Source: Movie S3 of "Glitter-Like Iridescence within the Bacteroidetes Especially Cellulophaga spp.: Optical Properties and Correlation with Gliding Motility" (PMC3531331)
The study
The authors grow strains of Cellulophaga and other Bacteroidetes on several agar media, photograph the colonies and measure their reflected light, and examine the colony edges by time-lapse microscopy. "Glitter-like iridescence" is their term for bright, small centres of colour seen on colonies under direct oblique light.

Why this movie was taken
To follow the colony edge and its iridescence in time. It shows one edge of a colony of Cellulophaga lytica DSM 2040, a marine strain chosen for its intense iridescence, after 24 h on Cytophaga agar (CYT, made with artificial seawater). No dye or fluorescent marker is described; the bright colours are light reflected by the colony (iridescence), not a label. Single panel, one photo every minute, 50 frames, about 50 min in total. No clock or scale bar is visible in the frames shown. The microscope is not stated for this movie; probably a stereomicroscope with transverse halogen illumination, as used for the other colony-edge time-lapses.

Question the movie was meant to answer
How do the colony edge and its coloured reflections behave over time?

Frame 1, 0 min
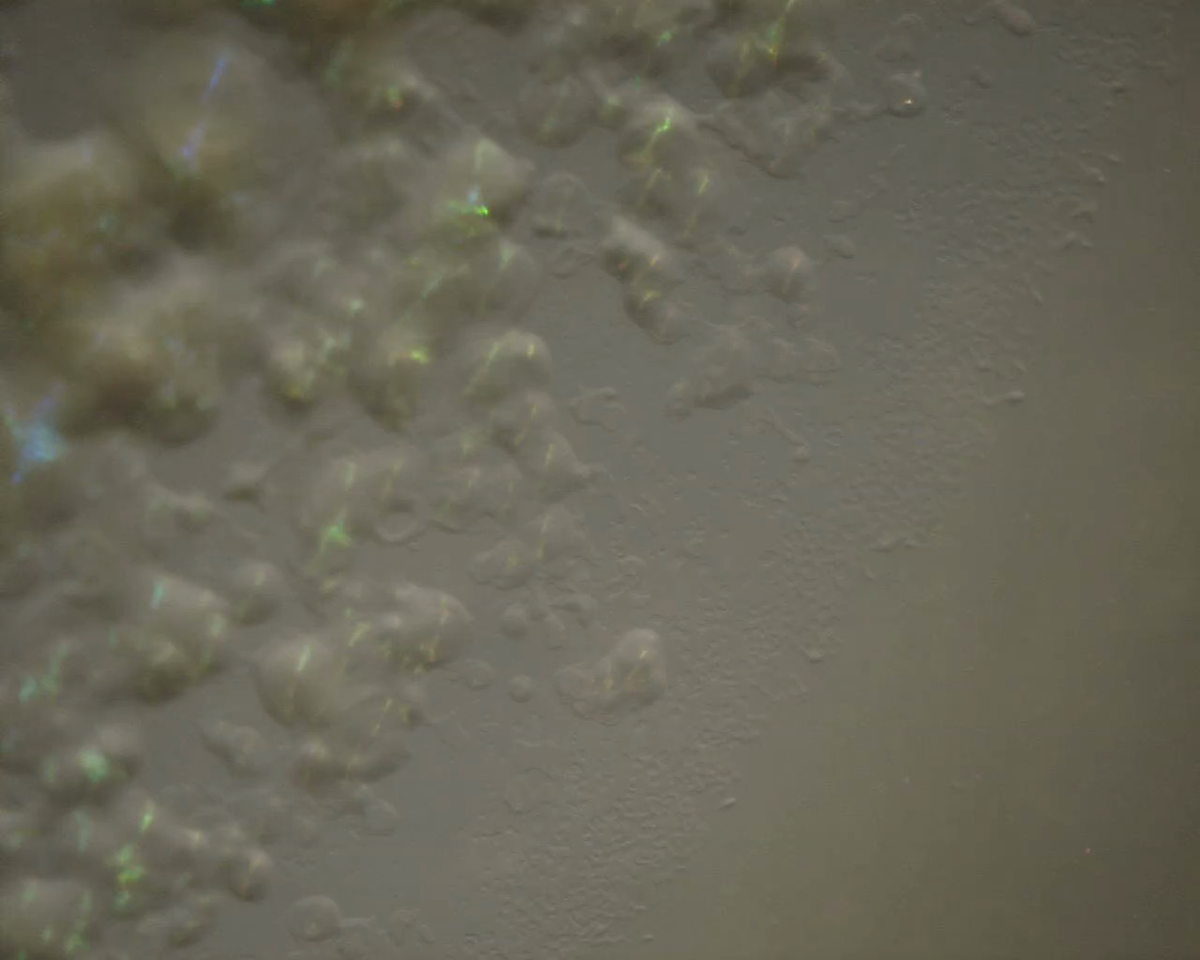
This is the spreading margin of a *Cellulophaga lytica* colony, where rod-shaped cells move over agar by gliding while they also grow and pile up. In related Bacteroidetes, gliding needs no flagella: a cell-envelope motor carries surface adhesins along the cell body, pulling it over the substrate or its neighbours. The cells contain no dye here, so the bright reflections are probably structural colour. Later work on this species points to closely packed rods in ordered arrays, whose spacing and tilt set which wavelength returns to the viewer.

After 24 h on CYT agar, the colony is graded from edge to interior. Bare agar meets a fringe of thin, rough-textured groups of cells, probably small gliding rafts. Behind it lies a smoother, thin film, then scattered rounded mounds that become larger and merge inward. The glints sit almost entirely on the mounds, as short streaks and points, which suggests that colour needs a multilayer with local order. Some reflections deeper inside have shorter wavelengths than those on the outer mounds, consistent with different packing or viewing angle.

A single frame cannot show movement. The series will test whether the fringe advances, whether mounds rearrange, and whether each glint persists or flickers as its cells shift.

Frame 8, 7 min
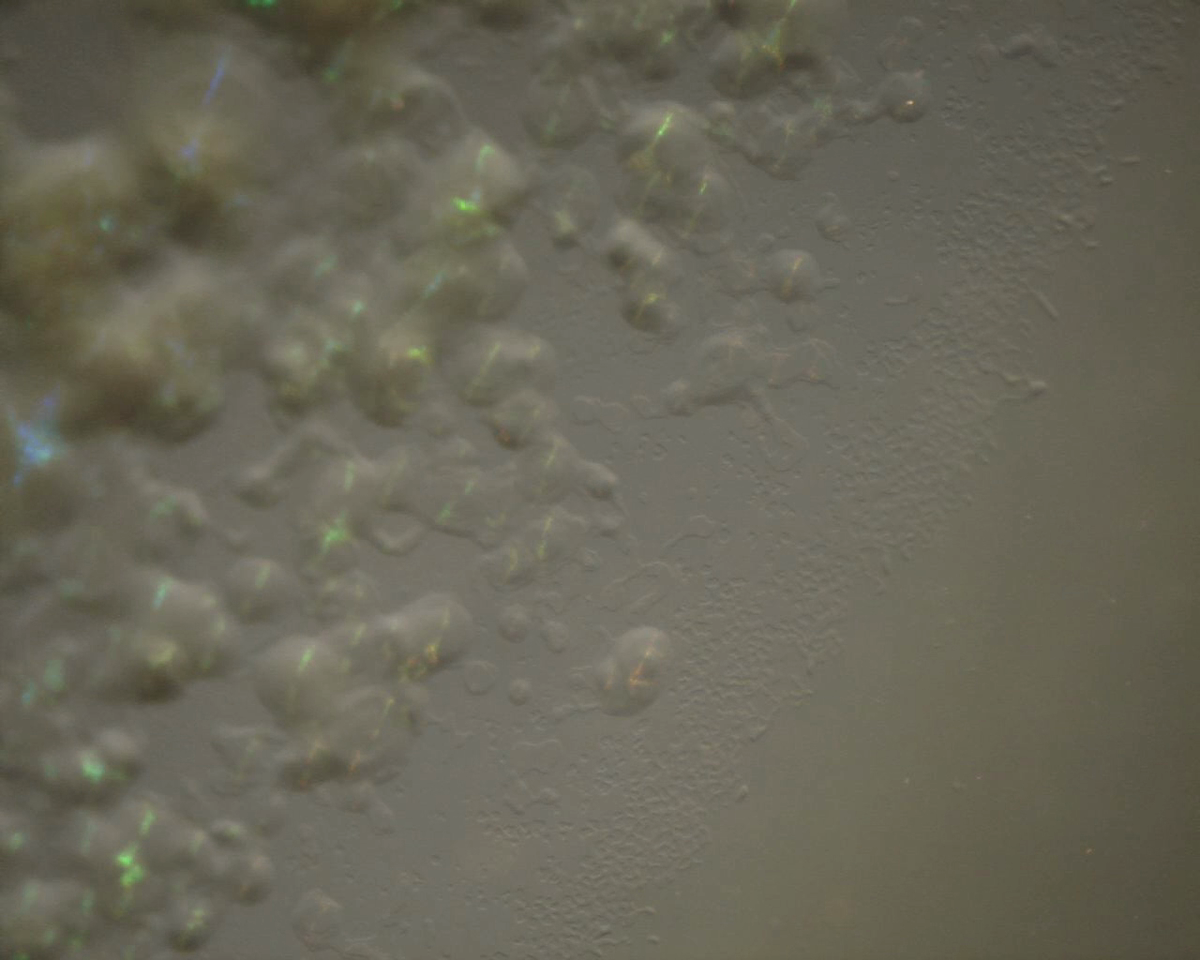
The colony is spreading by cell movement, and its outer zones are remodelling faster than its interior. The fringe has crept a short way onto bare agar, with its small groups of cells rearranged, one knob-tipped projection carried outward and one leading raft now lying clear of the front. Seven minutes is probably too short for growth to explain this, so gliding is the likelier driver; in this study's companion movie of another strain, rafts of aligned rods at the extreme edge travel together within a minute.

Behind it, cells are being gathered as well as spread. The isolated mound nearest the fringe has drawn in its irregular inner flank and become a compact dome. It already carried faint streaks at the start, and their long-wavelength part has at least doubled in strength, steadily, as the mound rounded. Beside another low aggregate, a thin outward strand has become a neck ending in a flat lobe. The stronger streak may mean that cells stacked into better-ordered layers, or simply that the rounder surface now meets the lamp at the right angle.

Large inner mounds barely move, and most of their glints persist with small changes in shape and brightness, so their reflecting structure is stable over minutes.

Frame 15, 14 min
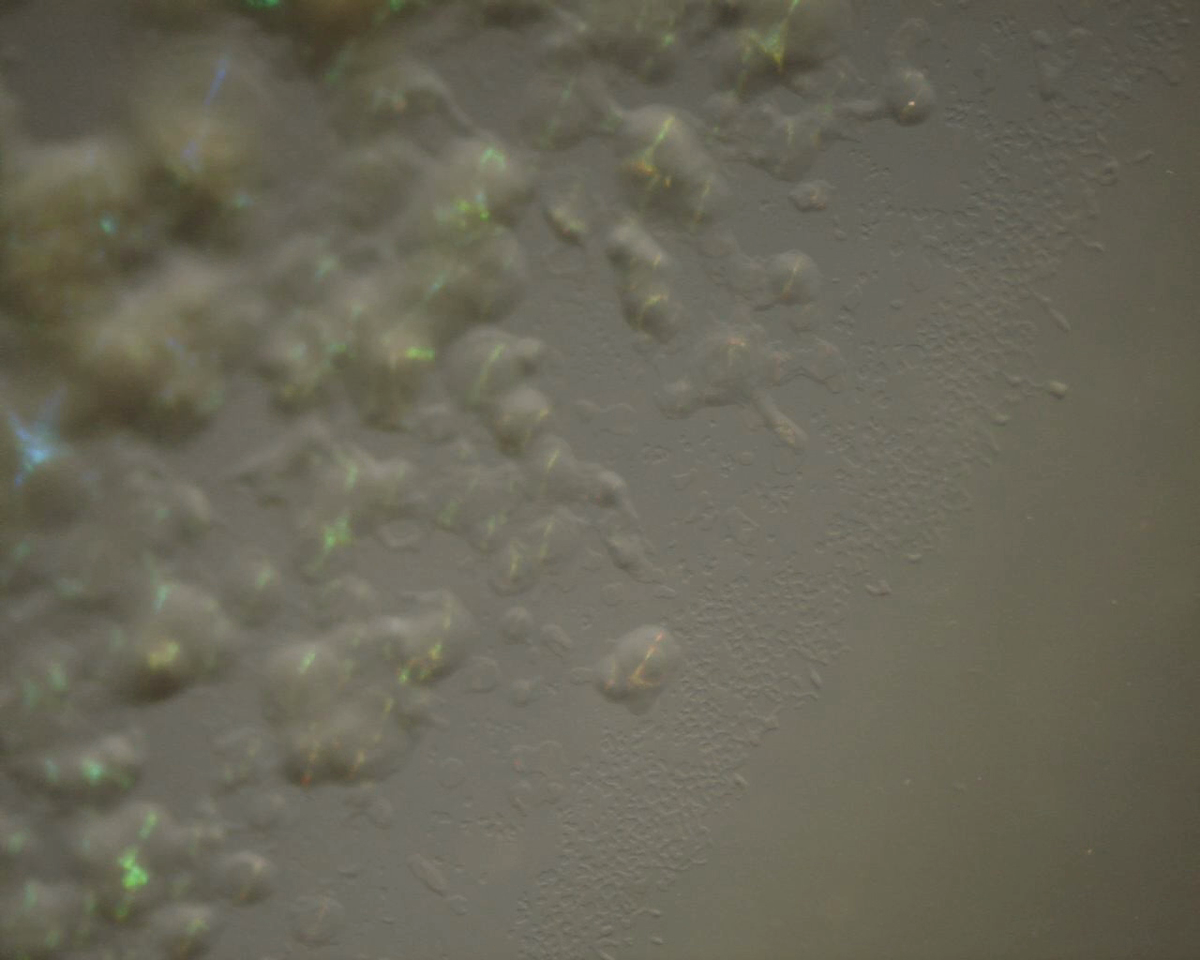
The colony is now gathering thin film into thicker mounds while its fringe keeps edging outward. Cells in the branched aggregate behind the fringe have piled up: its body has thickened, its outward lobe has become a narrow finger, and faint long-wavelength glints have appeared on both. A flat patch nearby has rounded up into a small mound. Neighbouring mounds have also fused into elongated bodies, each keeping separate streaks, so merging has not erased the local reflecting structure. Cell-to-cell adhesion combined with gliding probably drives this; surface tension of the wet film could help.

Cells also stream from one mid-zone cluster in a tapering outward trail, and a knob-tipped raft at the fringe has advanced on a thinning connection.

Glints again outlast minutes, but one bright patch breaks into several points. Many streaks share one orientation across separate mounds, so lamp angle and surface slope probably help select which ordered regions shine.

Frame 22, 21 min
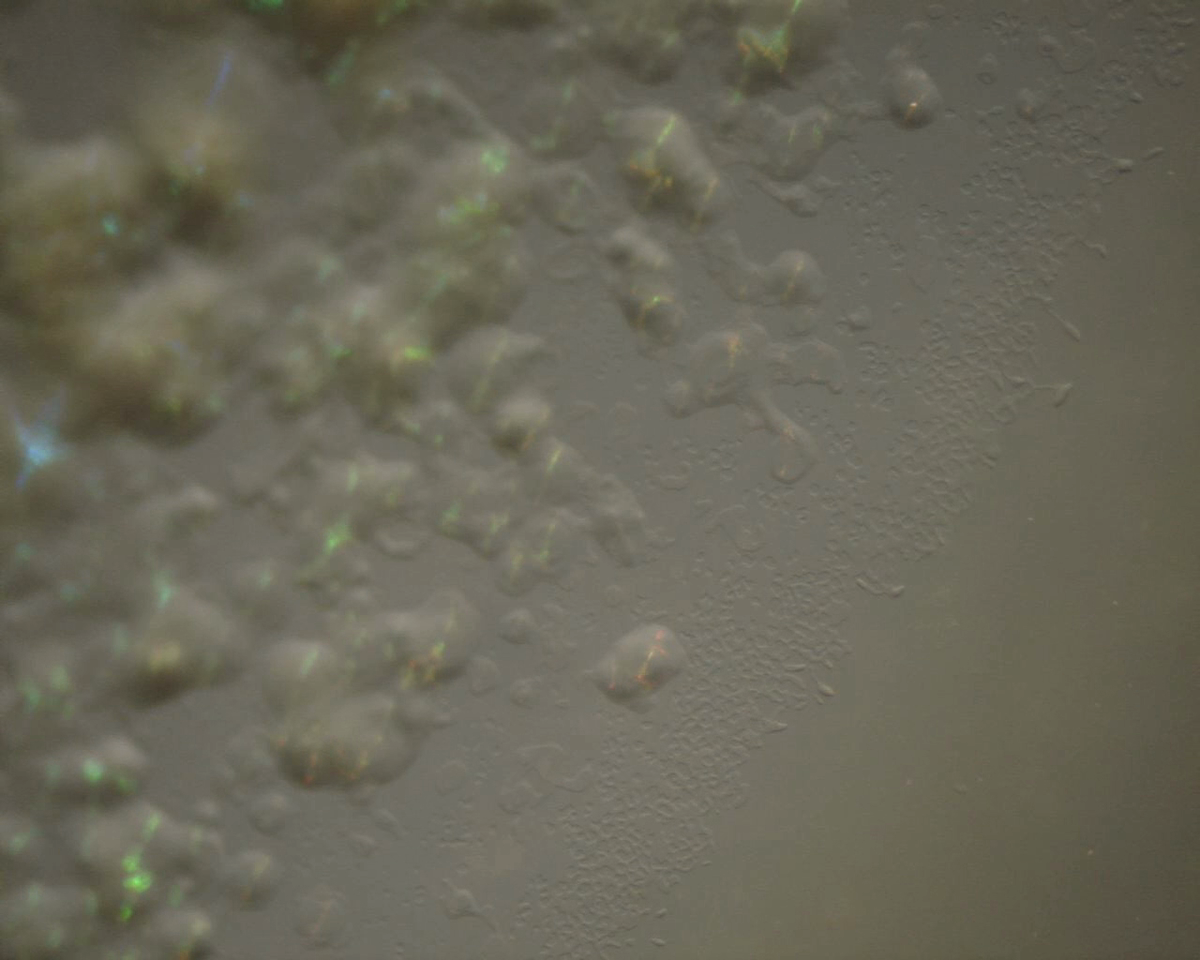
The colony keeps exchanging cells between thin film and mounds, and this now clearly runs both ways. Cells in the finger of the branched aggregate have moved further toward the fringe, and its narrow tip has opened into a broad, flat lobe, so piled cells can spread out again. A small body among the inner mounds has likewise begun to flatten while its glint dims, as expected if colour needs a thick enough ordered stack, though a changed surface slope could also dim it.

Elsewhere cells are gathering. The outward trail noted earlier has shortened and merged with its neighbouring mound. The outer body of the large double mound has thickened, with long-wavelength points along its base, while its inner body has lost some relief; the two stay joined. This probably reflects gliding against cell-to-cell adhesion, perhaps with wet-film tension.

The foremost knob-tipped raft has almost stopped, but much of the front behind it still fills forward at about the earlier pace, as its rafts join into a looser mesh with small gaps. The compact dome stays put and its long-wavelength streak persists with a changed outline, so packing or tilt probably shifts locally without destroying the reflecting structure.

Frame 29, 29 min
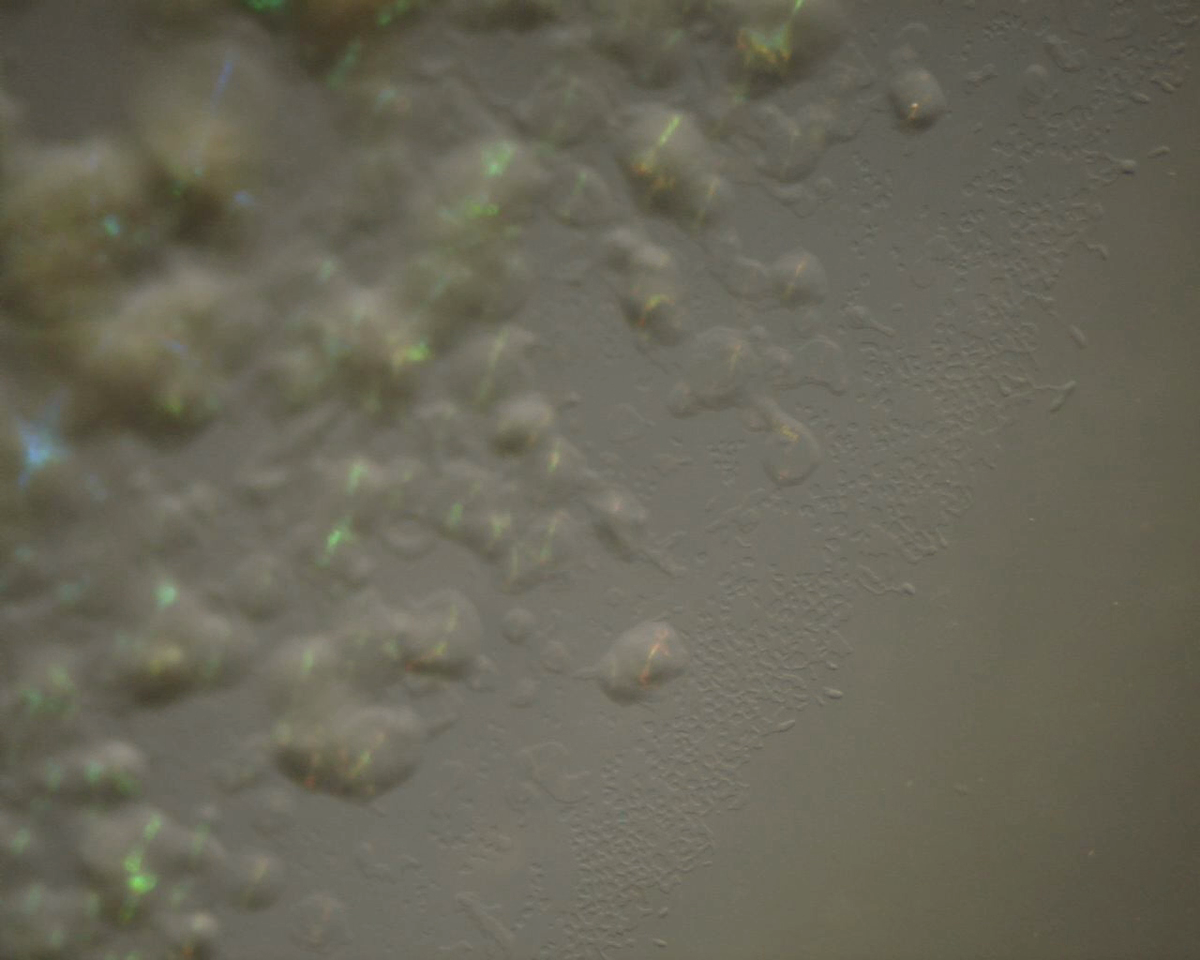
Cells keep shuttling between spread film and piled mounds, and the branched aggregate now shows the full cycle. Its outward lobe, flat at 21 min, has begun to round into a bulb on a narrow neck, and the long-wavelength glint where neck meets bulb has strengthened. Cells probably flowed down the neck and stacked at the tip, again linking colour to thickness, although the rounder slope could also catch the lamp.

The mid-zone cluster has sent out a new tapering trail toward the fringe, so its earlier withdrawal was temporary. Nearer the fringe, a small young dome has put out a short, club-tipped trail of its own, so such extensions are not peculiar to one cluster. The compact dome holds its place and streak and keeps a thin strand on its inner side. The outer body of the large double mound has gone on filling out and casts a deeper shadow.

The leading rafts advance little, and one hangs back to the fringe by a strand so thin that it is barely visible, consistent with gliding stretching the adhesion between cells. Stretches of the front beside the compact dome are still filling forward. Interior glints mostly persist.

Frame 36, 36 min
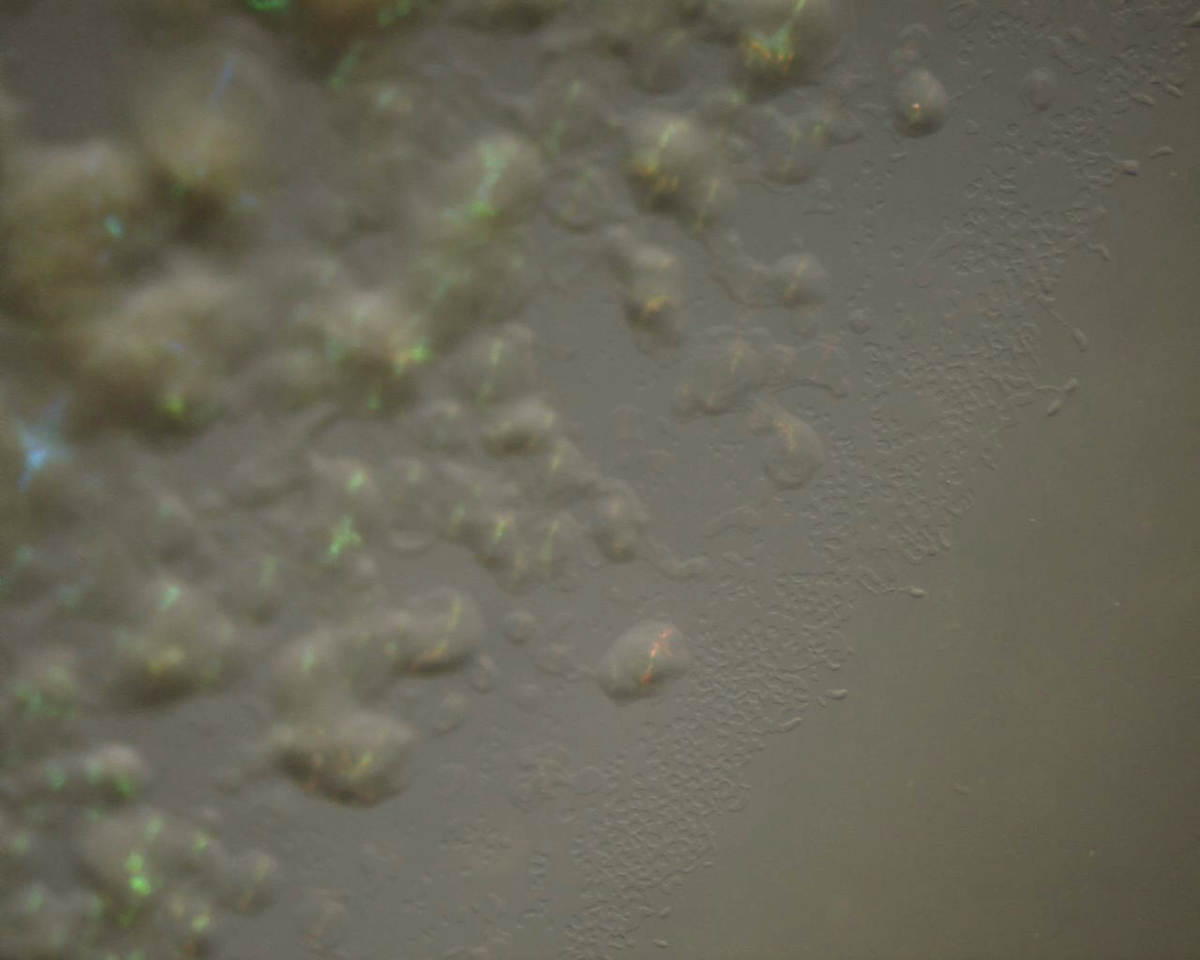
The colony is still exchanging cells between mounds and film, and small groups are now being let go. The small dome near the fringe has parted from its club-tipped trail, which sits ahead of it as a separate flat patch. The outward spike of the double mound has likewise pinched off, leaving its outer body narrower but just as thick. Cells probably left these links at both ends until too few remained to hold them together.

The bulb of the branched aggregate is rising: it has drawn in and shortened its neck, which is frayed where it meets the parent, but no clear gap has opened. Its long-wavelength glint now runs as a streak down the bulb's inner shoulder, so reflecting order, or a favourable slope, forms as this small group piles up.

The mid-zone cluster has rounded up and gained a long-wavelength glint near its base, while its outward trail has lengthened and acquired a knobbed tip. That again pairs piling with colour.

The leading rafts gain little ground, and the one on a thin strand stays tethered. The compact dome's streak and most interior glints persist, though some change shape as cells probably reorient locally.

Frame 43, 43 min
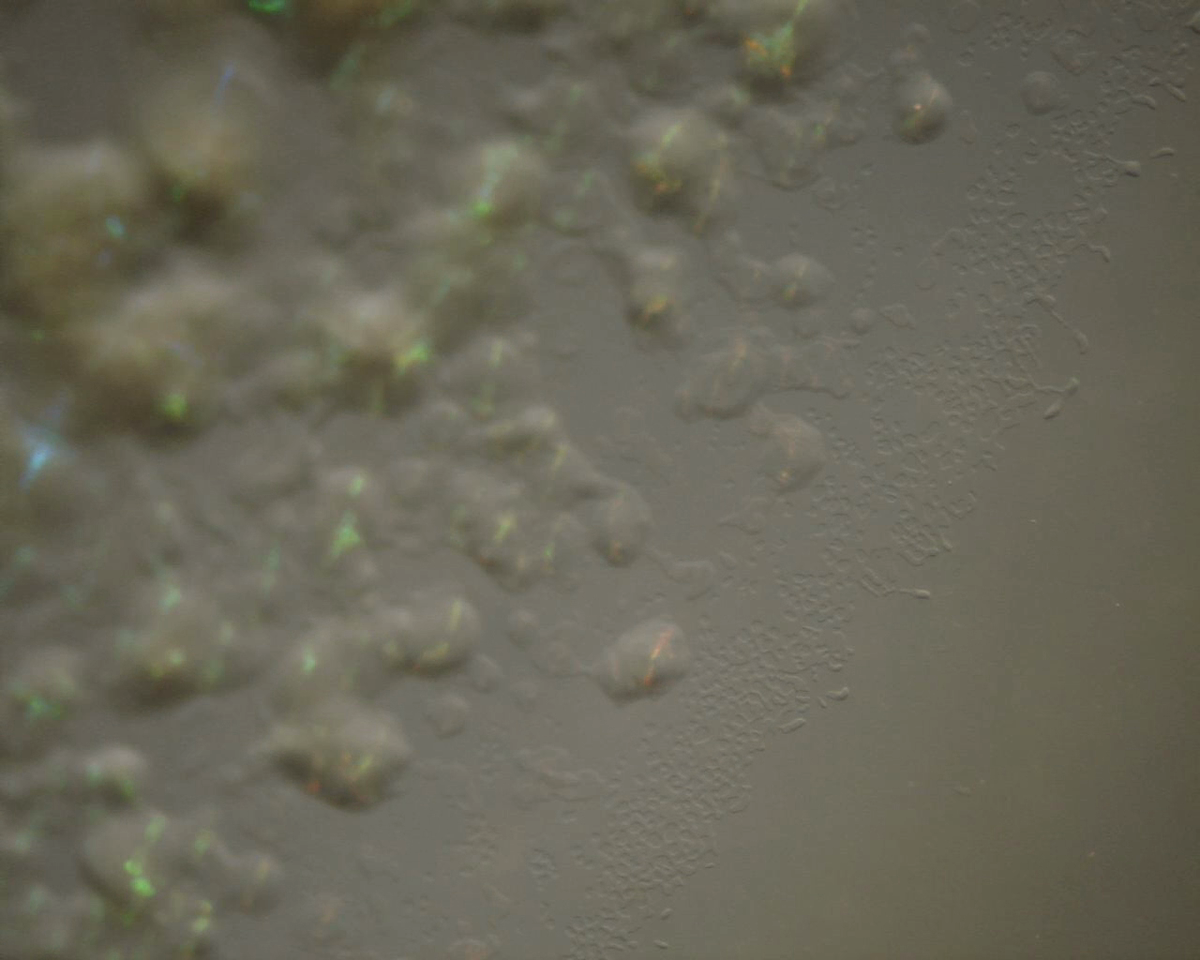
The colony is still redistributing cells behind a nearly stalled fringe. Cells in the bulb of the branched aggregate keep piling up: it has become a fuller dome, still linked to the parent by a narrow neck. Its glint has nonetheless weakened to less than half of its strength at 36 min, leaving a dimmer streak and a bright point near the outer base. Thickness alone therefore does not set the colour; cells probably restacked or tilted as the surface slope changed.

The mid-zone cluster keeps its rounded body and its new glint while its knobbed trail flattens, and a low inner dome spreads almost into the film. The flat patch released by the small dome has widened but stays separate. Cells are also gathering: the double mound's outer body has become more compact, and a long-wavelength point at its base has brightened again.

Leading rafts hardly advance, so local rearrangement outpaces net spreading here. The inner side of the fringe is smoothing out, so its rough band is becoming narrower. The compact dome's streak and most interior glints persist, consistent with stable packing in thick mounds.

